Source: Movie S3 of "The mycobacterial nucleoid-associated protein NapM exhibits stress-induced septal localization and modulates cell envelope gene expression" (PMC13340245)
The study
The authors examine what NapM, a DNA-binding protein of the PadR family, does in Mycobacterium smegmatis. They compare strains lacking or overproducing it, and follow fluorescently tagged NapM in live cells with and without antibiotics.

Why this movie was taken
To follow NapM together with DivIVA (Wag31), a main regulator of the division machinery, in the same living cells. The cells make NapM-mNeonGreen (green) and an additional copy of DivIVA fused to mCherry (red). They grow in an ONIX microfluidic chamber at 37 °C and are exposed for 8 h to ethambutol (EMB), an antibiotic that blocks cell envelope synthesis, which is then washed out; the frames shown do not mark when the drug is added or removed. Three panels: left DivIVA-mCherry, middle NapM-mNeonGreen, right merge. One frame every 10 min; printed clock 0 to 690 min. Green and red arrows, according to the caption, were added by the authors for the respective proteins. Scale bar 1 µm.

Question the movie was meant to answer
Where in the cell are NapM and DivIVA during and after ethambutol exposure, and how do their positions relate over time?

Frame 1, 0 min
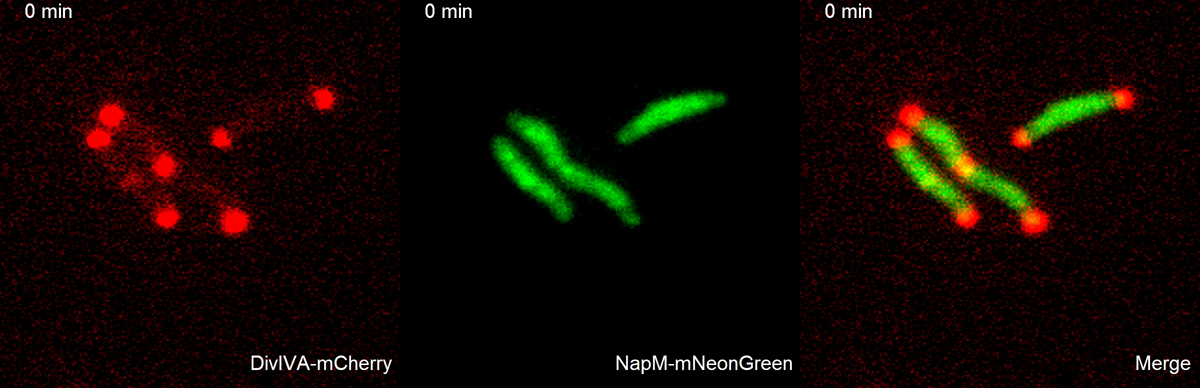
These *Mycobacterium smegmatis* rods elongate from their poles rather than along their side walls. DivIVA (Wag31), a coiled-coil protein known to gather at strongly curved membrane, organises envelope synthesis at those tips and also collects at division sites, which become the new poles of the daughters. Ethambutol blocks the arabinosyltransferases that build arabinan, so it should strike where new envelope is made. The experiment asks whether NapM, a DNA-binding protein, keeps its place in the cell under that stress and how it is positioned relative to DivIVA.

At the start, the cells look normally organised. Every free tip carries a compact DivIVA focus, and the foci at the two ends of the isolated cell differ in size, as expected if its poles are of unequal age and growth activity. The longest rod also has DivIVA near its middle, where it bends, so it is probably at or past septation with its daughters still attached. Its neighbour shows only a faint mid-cell signal, perhaps an early division site.

NapM fills the cell bodies and fades toward the tips, without forming foci. That fits nucleoid binding, but without a DNA label a cytoplasmic pool cannot be excluded. Its overlap with DivIVA at the presumed septum does not yet show specific recruitment.

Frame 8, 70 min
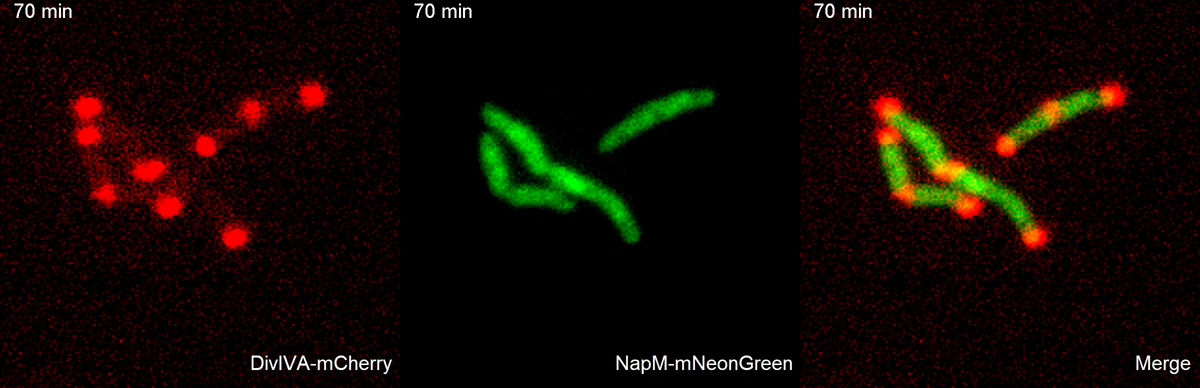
The cells are growing fast and completing division. Each of the two neighbouring rods lengthens by about a fifth over 70 min, and the isolated cell by roughly 6%. The shorter neighbouring rod abruptly bends into a V between 50 and 60 min, hinged at its mid-cell DivIVA focus. This looks like V-snapping: in mycobacteria, daughters already divided by a septum stay joined by outer wall until it breaks under tension, often on one side first. I called that faint signal perhaps an early division site; the snap within an hour shows that division was already well advanced.

The isolated cell accumulates mid-cell DivIVA from about 40 min, probably at a maturing septum that will supply two new poles.

NapM stays spread along the cell bodies. From 10 min it dips by about a fifth at the long rod's DivIVA site, as a septum closing off cytoplasm and DNA would cause, but it shows no such gap at the other two sites. It dims in the isolated cell, perhaps through bleaching, dilution or focus. The bright patch on the long rod lies beside the swung daughter, so overlapping cells could explain it.

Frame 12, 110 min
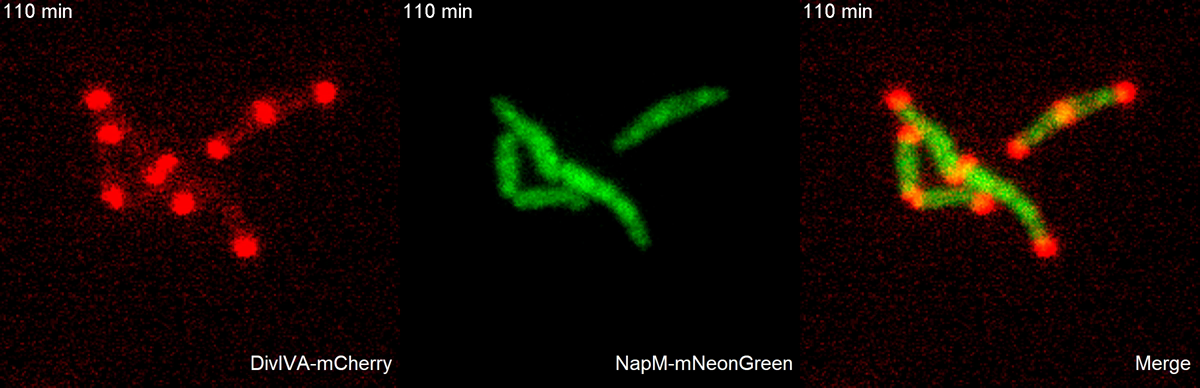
The long rod is completing the division suggested at the start. Its single elongated mid-cell DivIVA focus tilts across the cell axis and, by 110 min, resolves into two adjoining foci. Each probably marks the new pole of one daughter, and their offset suggests the daughters are slipping past each other as the joint loosens. The V-snapped pair folds further, its angle closing gradually from about 120° to 100°, as expected if a remaining wall hinge still joins the sisters.

The isolated cell keeps DivIVA at mid-cell, now nearly as strong as at its poles, supporting a maturing septum, but has not separated. It lengthens by only about 3%, while the other rods gain some 6-8%. A cell near division, putting envelope into its septum rather than its poles, would look like this, and so would a slight tilt.

NapM remains along the cell bodies and does not split into paired foci with the long rod's DivIVA. At the isolated cell's division site it is some 20-25% brighter than beside it from 80 to 110 min, a rise at the edge of NapM's ordinary unevenness, so recruitment there is possible but not shown.

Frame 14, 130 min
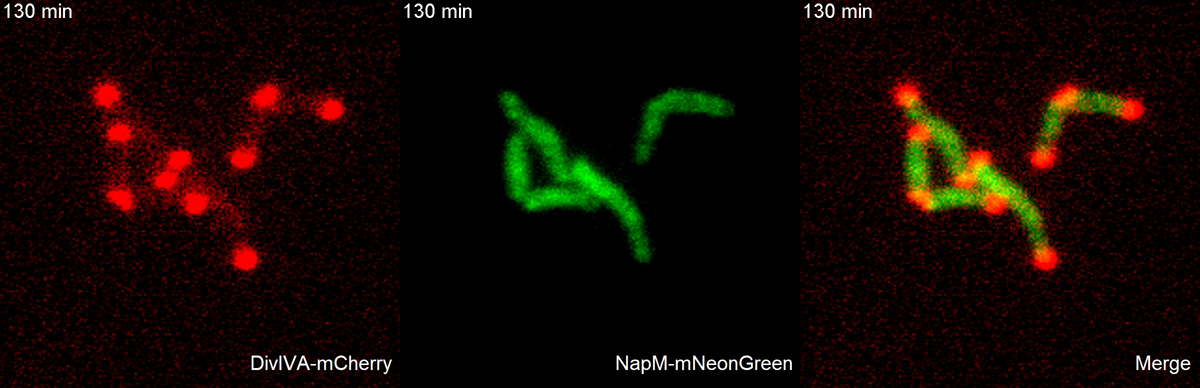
The isolated cell now V-snaps, completing the division its mid-cell DivIVA had been building toward. It stays nearly straight until 120 min, then by 130 min bends sharply to roughly 100°, hinged at that focus. A jump within one 10-min interval fits mechanical rupture of the outer wall on one side, with the intact side as hinge. DivIVA broadens along the outside of the bend, where the two new poles are probably being exposed. The snap supports nearness to division as the reason for its earlier slow lengthening.

In the long rod, the paired DivIVA foci move further apart as the daughters offset, each now marking its own new pole. The older V-pair holds its angle near 95–100°. Arms of both pairs lengthen slightly, so growth has not stopped.

NapM continues around the fresh bend without a distinct focus or a clear gap, so separation has not visibly recruited it.

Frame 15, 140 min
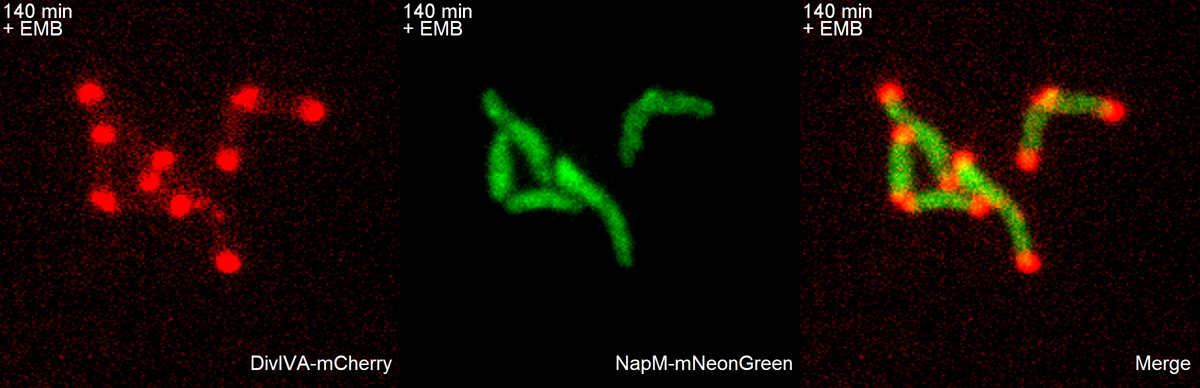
Drug exposure is now marked: "+ EMB" first appears at 140 min. The growth and three divisions so far therefore most likely belong to the untreated baseline, in which the long rod, followed as its two daughters, lengthened by about 30% in 110 min.

At this first marked time point, the cells show no clear response. DivIVA remains compact at every old and new pole, both V-pairs stay hinged near 95–100°, and arm lengths barely change. Ethambutol stops new arabinan being made but does not directly remove existing wall, so a delay before visible damage would be reasonable. The lower daughter of the long rod carries faint DivIVA along its body, possibly an early division site, but one frame cannot establish that.

NapM still fills the cell bodies without polar foci. Its brightest patch lies just behind that daughter's new pole, away from the V-pair's arm, so overlap with that arm explains it less well; sister overlap or nucleoid position remain possible.

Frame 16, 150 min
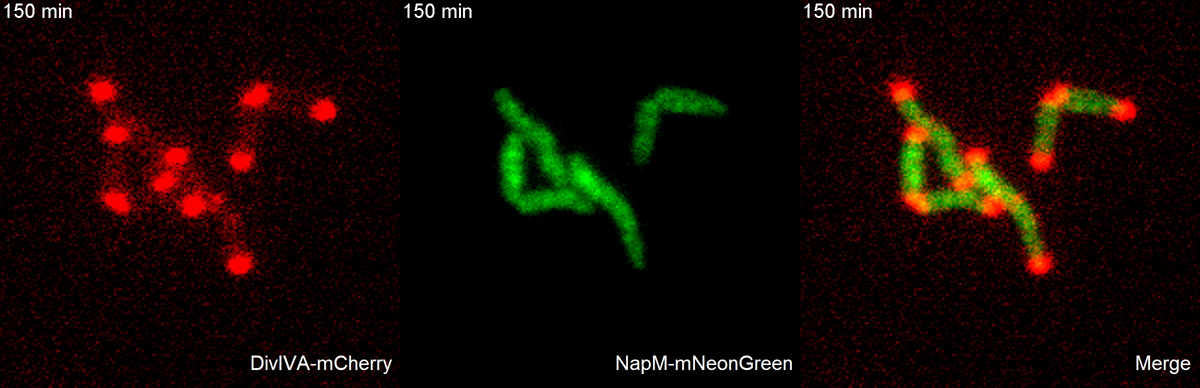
Ten minutes after the marked switch, the cells show no resolvable response to ethambutol. The "+ EMB" text appeared only at 140 min, so it most likely marks the start of treatment. If so, its absence now does not mean washout, and an 8 h exposure would run to about 620 min. Any block in arabinan synthesis would still be acting on only a little new envelope, while the older wall keeps the rods' shape.

DivIVA still sits in compact foci at every old and new pole, both pairs of sisters remain hinged, and any changes in length or angle are too small to separate from measurement error. Faint DivIVA persists along the lower daughter of the long rod, but its main patch now lies closer to the neighbour's tip, so it remains weak evidence for a division site.

NapM stays along the cell bodies. Its patch behind that daughter's new pole is slightly dimmer, no more than focus could explain, and NapM has not moved to the poles.

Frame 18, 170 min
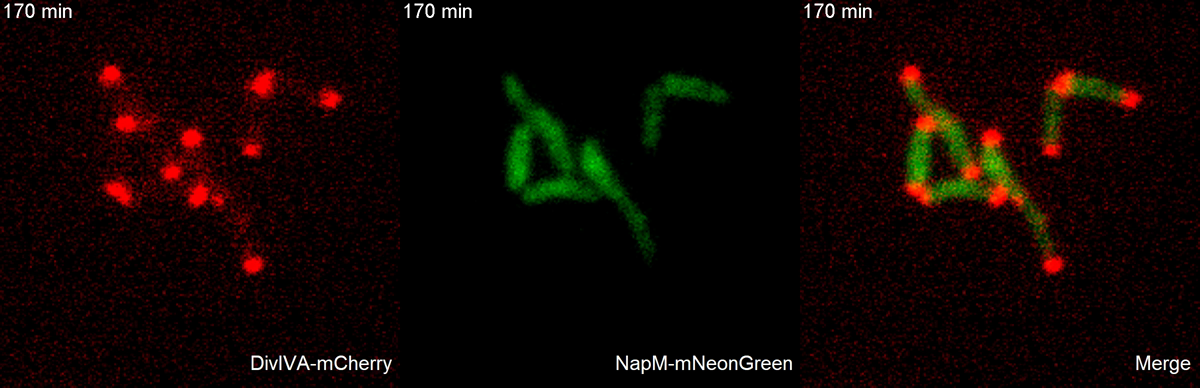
The lower daughter of the long rod keeps elongating about 30 min after the "+ EMB" label, so envelope growth has not yet stopped there. Its pole-to-pole path lengthens by roughly a tenth, and its new pole slides further past its sister's. The sister gains only a few percent, while the isolated V-pair's arms barely change. That unevenness could reflect different stages of growth, an early drug effect or tilt.

DivIVA in the lower daughter now forms a small, distinct focus near mid-cell, separate from the neighbour's tip. I called the earlier faint signal weak evidence for a division site; this makes one more likely, though overlap with that tip is not fully excluded.

The polar DivIVA foci shrink and NapM dims in most cells together, so focus or bleaching explains this better than disassembly or NapM loss. NapM fades most in the lower daughter's old-pole half, possibly through tilt or unequal nucleoid signal. It still spreads along the bodies without gathering at the new DivIVA focus.

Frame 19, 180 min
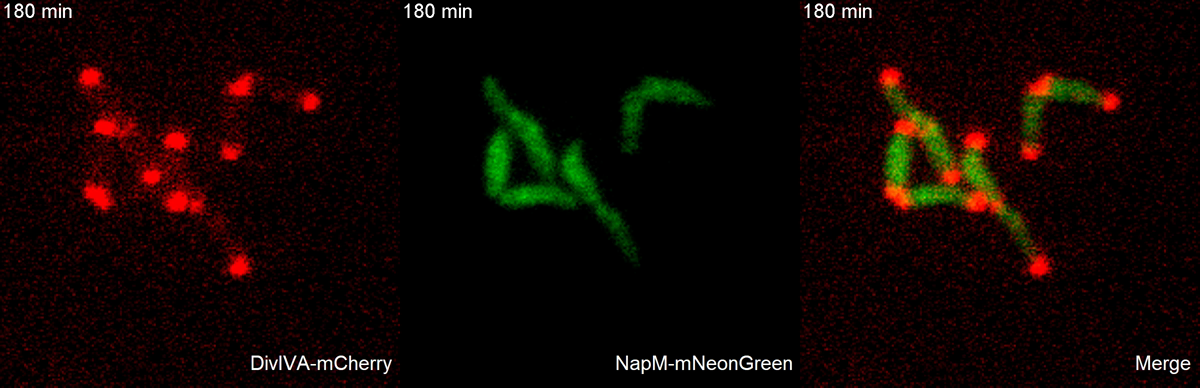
The lower daughter shifts away from its sister about 40 min after the "+ EMB" label, but its growth stalls or slows: after roughly a tenth over the preceding interval, its pole-to-pole path gains only 1-2%, within measurement error. The other cells also change little in length, so arrest by ethambutol is possible, but one interval cannot show it.

Both poles of this daughter move about equally relative to the neighbouring cells, widening the gap between the sisters' new poles, while its middle stays beside the V-pair's tip. The rod therefore bows by some 15-20° at its mid-cell DivIVA focus. A weaker wall at a forming division site could bend there, but contact with the neighbour might act as the pivot. Because the focus keeps its spacing from that neighbour's tip, overlap remains a rival explanation.

DivIVA stays compact at the poles and both V-pairs remain hinged. NapM follows the bend along the cell body, without concentrating at the focus or moving to the poles.

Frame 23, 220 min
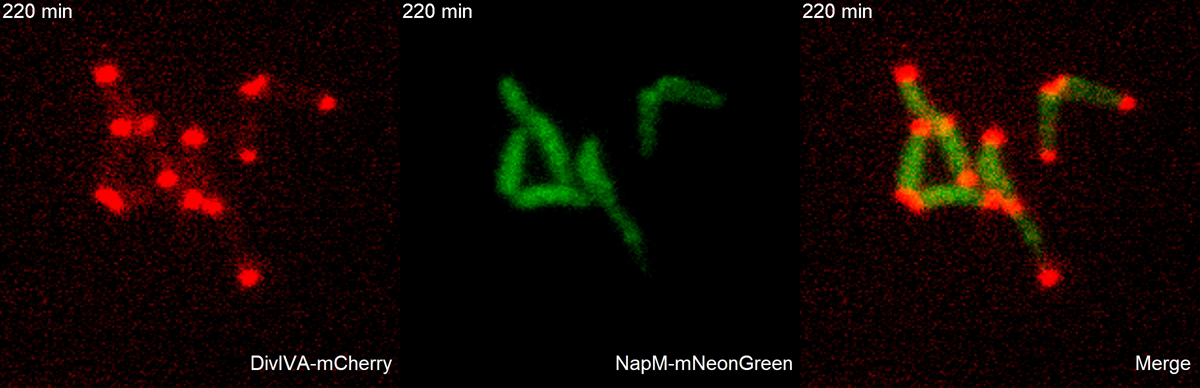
Both sisters from the long rod are now organising probable new division sites, about 80 min after "+ EMB" appeared. In the upper sister, faint DivIVA beside the V-pair's arm tip sharpens gradually into a distinct focus near mid-cell. The lower sister's mid-cell focus also strengthens, nearly matching the adjacent tip. This makes overlap with that tip a less likely explanation, though neither site shows division yet.

The cells also keep elongating: both sisters and the older V-pair gain about 4-6%, the isolated pair about 3%. The apparent stall at 180 min was therefore not lasting arrest. Growth is modest, so partial inhibition by ethambutol remains possible. The lower sister's bend relaxes somewhat, which gives little support to a weakened wall there.

NapM still does not concentrate at the new DivIVA foci. It runs through the upper sister's site but narrows at the lower one's, and by 220 min it retreats from that cell's old pole. Nucleoid rearrangement could do this, but tilt out of focus could too.

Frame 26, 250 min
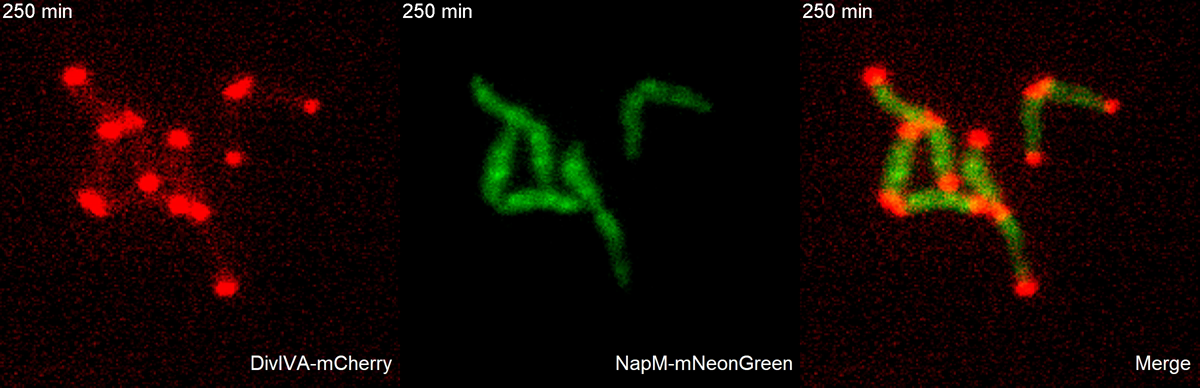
The upper sister bends at its mid-cell DivIVA focus while both sisters keep growing about 110 min after "+ EMB" appeared. Its bend holds near 20° until 230 min, jumps to just over 30° by 240 min, then increases more slowly. That pace hints at a joint giving way at a division site, but the earlier V-snaps swung much further. The V-pair's arm tip sits inside the bend and could act as a pivot, so completed division is not established.

The two sisters each lengthen by about 5% since 220 min, and the older V-pair gains about as much, while the isolated pair does not lengthen measurably. Growth is therefore slower than before the drug, but not uniformly arrested; ethambutol may be slowing the cells, though tilt contributes uncertainty.

NapM runs through the bend without a focus or a lasting gap. It again reaches the lower sister's old pole from 240 min, so its earlier retreat was temporary, favouring tilt out of focus over lasting nucleoid rearrangement. DivIVA stays compact at the poles.

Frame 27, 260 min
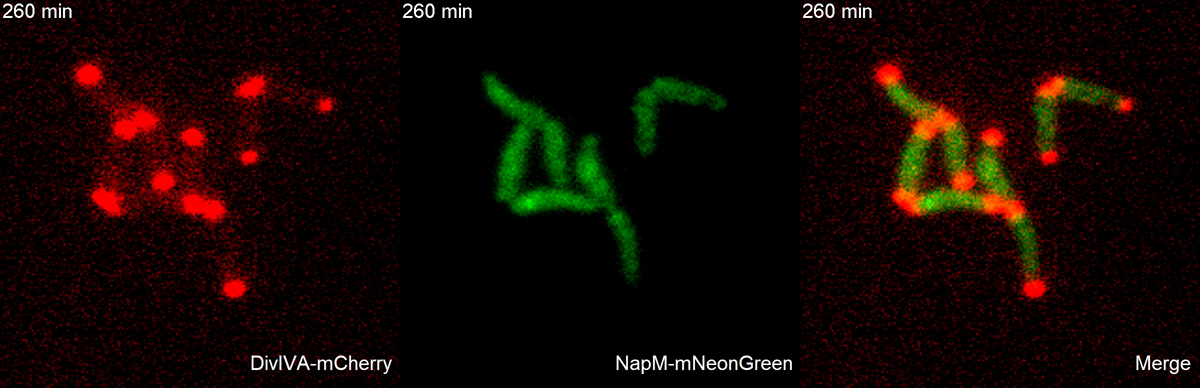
The lower sister pivots slightly at its mid-cell DivIVA focus about 120 min after "+ EMB" appeared. Its old-pole half swings by only about 4° relative to its new-pole half, while the neighbouring cells keep their arrangement. NapM shows a more distinct narrowing at that focus, consistent with a septum separating the two cell bodies. The swing is far smaller than the earlier V-snaps, so division is not established, and contact with the V-pair's arm tip could still act as the pivot.

The upper sister does not bend further: it holds near 35°, so its joint has not gone on to snap. No cell lengthens beyond measurement error. Ethambutol could be slowing growth, but one interval cannot show arrest.

DivIVA stays compact at poles and probable division sites. NapM brightens beside the V-pair's hinge, within the cell body rather than at the DivIVA focus; nucleoid position or focus could explain this single-frame patch.

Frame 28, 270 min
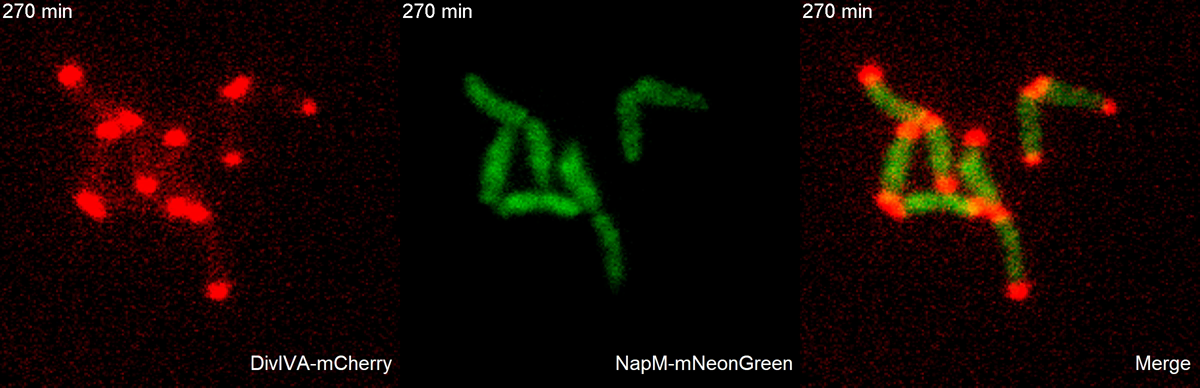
The upper sister now probably holds two separated cell compartments at its mid-cell DivIVA site, about 130 min after "+ EMB" appeared. NapM, which had run through this bend, shows a notch there, and the lower sister's narrowing also persists. A septum excluding cytoplasm and DNA would do this, though sharper focus may contribute. The upper sister's bend stays near 35°, so neither site has snapped open.

The V-pair's arms may lengthen by a few percent, at the edge of measurement error, while the isolated pair does not. The tip of one arm and the lower sister's middle shift outward together slightly, suggesting that contact with this neighbour helps bend that sister. The whole field also moves together, which is not cell motility.

DivIVA stays compact at poles and division sites. The NapM patch beside the V-pair's hinge has evened out along the arm, so it was transient, and NapM still does not gather at DivIVA.

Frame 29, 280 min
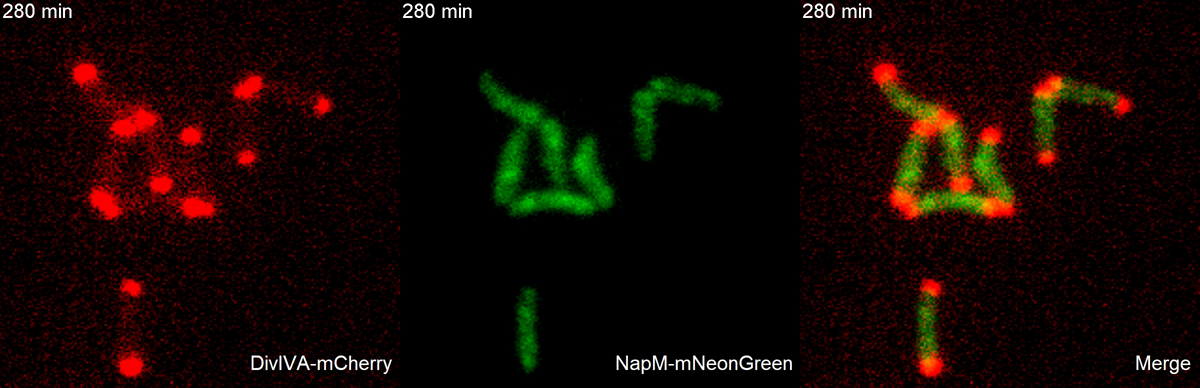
The lower sister has completed division: its old-pole half has broken away about 140 min after "+ EMB" appeared. That half is missing from its place, and a rod of matching length now lies more than a cell length away, so it is most likely the same cell. The movement is probably passive drift or flow in the chamber, as *M. smegmatis* does not swim. Its separation confirms that the mid-cell DivIVA focus marked a division site, which my earlier notes left open because of the neighbour's tip.

Unlike the earlier V-snaps, this joint failed completely within one 10-min interval. Flow on an already narrow connection could do that; drug-weakened wall is possible but untested. The detached cell carries DivIVA at both ends, and its retained sister keeps DivIVA beside the neighbour's tip, as expected for inherited new poles.

NapM remains along both separated bodies without polar foci. The upper sister and both V-pairs stay joined, with no clear growth.

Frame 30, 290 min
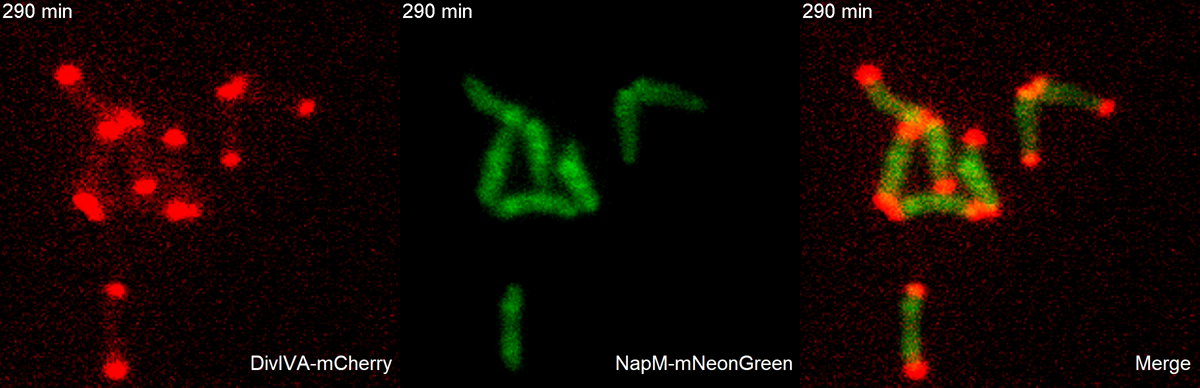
The detached daughter has settled: it now moves only with the whole field, keeping its position and orientation relative to the other cells. Its displacement was therefore a brief shift after the joint broke, not continuing drift, and the cell is probably now held against the chamber surface. It still looks intact about 150 min after "+ EMB" appeared, with compact DivIVA at both poles and NapM along its body. Its pole-to-pole distance rises by perhaps 3%, too little to call growth.

The remaining cells barely change. The upper sister keeps its bend without snapping, both V-pairs stay hinged, and the retained daughter does not lengthen. Slowed envelope synthesis could explain this, but 10 min is too short to separate arrest from slow growth.

NapM narrows slightly near the middle of the detached cell, where DivIVA shows no distinct focus. Nucleoid rearrangement could do this, but one frame cannot distinguish it from focus. NapM still does not gather with DivIVA at poles or division sites.

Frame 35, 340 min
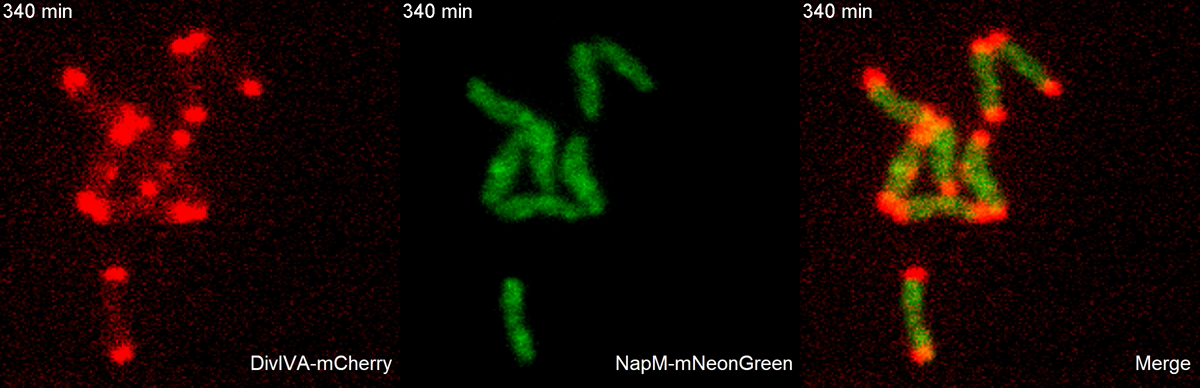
The cells have almost stopped elongating about 200 min after "+ EMB" appeared. Over 50 min, pole-to-pole lengths change by only a few percent at most, less than earlier growth in several cells, so inhibited envelope synthesis is now more plausible, though tilt and the missing untreated comparison limit this.

DivIVA nevertheless appears away from the poles. A faint focus marks the retained lower daughter from about 330 min, and another appears beside a NapM bulge in the V-pair's arm next to the upper sister at 340 min. Both lie toward one cell edge, so they could be early division sites or misplaced side-wall DivIVA; the second rests on one frame.

The isolated V-pair jumps toward the cluster between 320 and 330 min and its hinge closes by roughly 20°. Flow probably moved it passively, without breaking the sisters' connection. The detached daughter also tilts and shifts, so it was not firmly settled as I suggested; its mid-cell NapM narrowing did not persist. NapM otherwise remains along the bodies, not at polar DivIVA.

